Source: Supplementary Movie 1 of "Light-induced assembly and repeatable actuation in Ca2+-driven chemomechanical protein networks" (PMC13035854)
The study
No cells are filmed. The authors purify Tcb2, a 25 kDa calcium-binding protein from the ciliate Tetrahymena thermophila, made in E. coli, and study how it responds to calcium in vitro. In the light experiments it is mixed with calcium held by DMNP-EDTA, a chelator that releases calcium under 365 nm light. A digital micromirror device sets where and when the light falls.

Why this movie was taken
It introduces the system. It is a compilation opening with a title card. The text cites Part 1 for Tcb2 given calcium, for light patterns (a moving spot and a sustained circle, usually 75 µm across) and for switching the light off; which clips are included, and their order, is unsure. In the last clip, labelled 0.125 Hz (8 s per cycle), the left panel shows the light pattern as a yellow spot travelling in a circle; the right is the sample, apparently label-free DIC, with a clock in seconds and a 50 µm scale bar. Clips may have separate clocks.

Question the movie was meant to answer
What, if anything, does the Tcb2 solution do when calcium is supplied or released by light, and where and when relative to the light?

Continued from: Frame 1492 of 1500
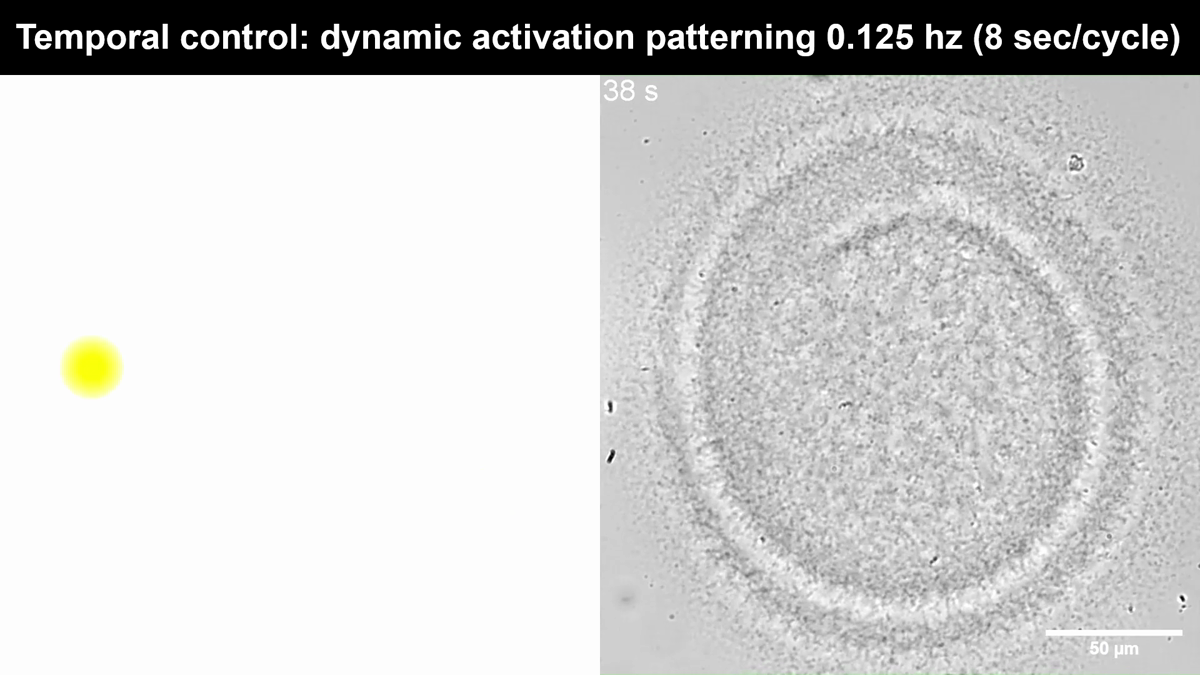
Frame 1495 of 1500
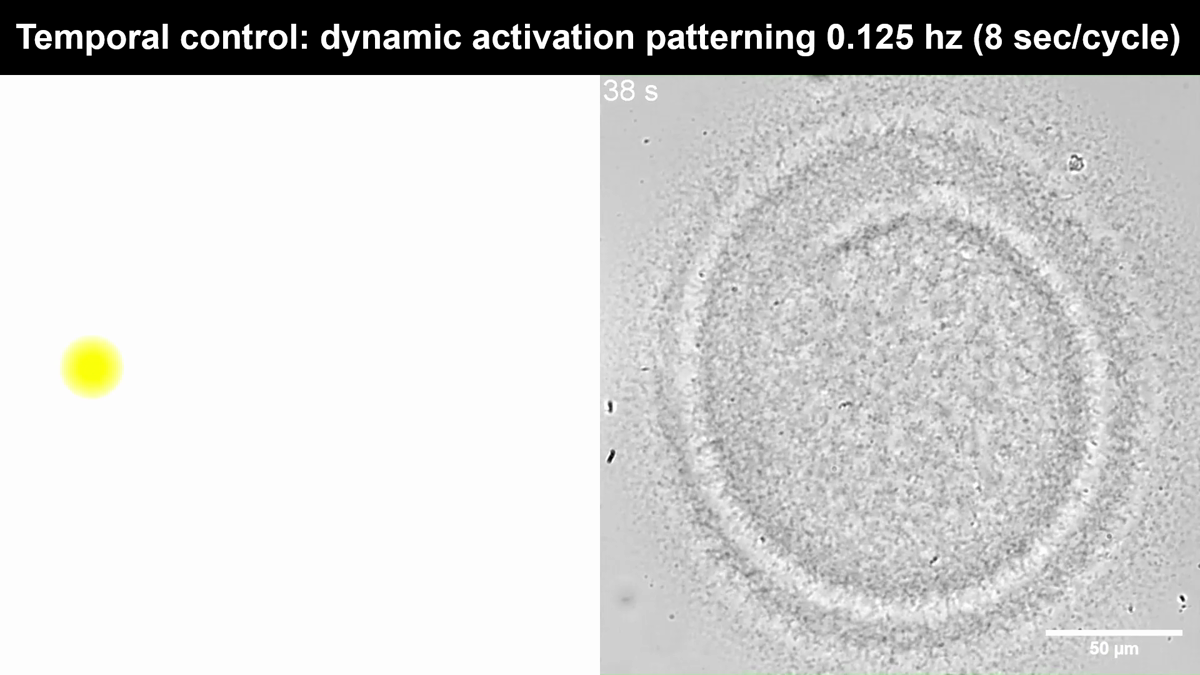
The Tcb2 mesh shows no change here: the clock stays at 38 s, the spot has not moved along its circuit, and the disc, pale band and outer mesh match grain for grain, so the clip is probably held on its last image. This stillness therefore says nothing about whether the network has stopped assembling or pulling.

The clip ends after nearly five laps with the light still on, so the loaded mesh has never been left in the dark. Each stretch was re-lit every 8 s, and the mesh's persistence shows only that Tcb2 did not let go between passes. Given longer darkness, calcium might still drain into the surrounding solution or onto intact DMNP-EDTA, and part of the protein could disperse; in earlier work, networks made by a 5 s exposure receded at their edges and otherwise persisted (PMC12661445). Calcium-driven assembly and early disassembly are well supported by this movie. Contraction is clear where calcium was supplied directly, and only about 1 µm under the circling light.

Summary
Tcb2 behaves as a calcium-switched network former that can also contract: dispersed protein becomes mesh where calcium rises, with no ATP supply or motor described. Calcium supplied directly drove a sharp assembly front about 130 µm into smooth solution by frame 451. Behind the front, newly formed mesh was drawn 15-20 µm back toward the calcium source while older mesh stood nearly still. DMNP-EDTA put the switch under light. Smooth solution at -1 s showed a faint star at 0 s, fine grain by 1 s and a stronger, wider mesh by 3 s.

Under the circling spot, Tcb2 first assembled along the light's path and dissolved behind it within seconds (0-6 s), probably as intact chelator and dilution removed calcium. On the second lap the mesh persisted and spread inward, filling a disc by about 16 s, but its outer margin still receded 10-15 µm between passes. The third pass built a dense rim and pale band near that receded edge, and the next lap continued outside it as a spiral. Released calcium probably accumulated faster than it was removed.

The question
Largely answered. Tcb2 assembles into mesh when calcium is supplied (frames 298-451) or released by light (772-787), within about 1 s and mainly where light falls, with blurring of up to about 8-10 µm. Early mesh dissolves within seconds after the spot leaves (1042-1300), so assembly can reverse. Later mesh outlasts each pass and spreads beyond the track (1300-1495), so response and light no longer match. Contraction is clear behind the calcium-fed front, where the mesh itself moves; fixed specks do not report it. Under the circling spot it is weak, about 1 µm, and the star shows none. This movie includes neither lasting darkness nor a sustained circle. In the paper's Supplementary Movie 2, mesh from a 100 s circle remained about 190 s after light-off, its outline shrinking about 14%.

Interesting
First, Tcb2 contracts as it assembles: each new strip shifts toward the calcium source and then settles, shortening locally by roughly a quarter. The motion is clear; whether calcium tightens existing bonds or new bonds pull strands together is unknown. Tracking labelled strands while imaging calcium, with an assembly-competent mutant that binds less calcium, would separate these.

Second, Tcb2 switches from following the light to retaining its history around the second lap. Calcium load may cross a threshold as chelator is used up; earlier work found a sharp calcium-loading threshold for assembly (PMC12661445). The switch is clear; the cause is moderately likely. Varying lap period, light dose and fresh DMNP-EDTA while imaging a calcium dye would test it.

Third, the spiral forms just inside the edge left by receding mesh, so it may be a seam between surviving and new network. Mesh on both sides creeps toward the dense zone by about 1 µm, which argues against a tear. The match in position is clear, the seam is a guess. Labelled Tcb2 would show depletion in the pale band, laser-cut strands would reveal tension, and delaying the third pass should move the rim farther inward.

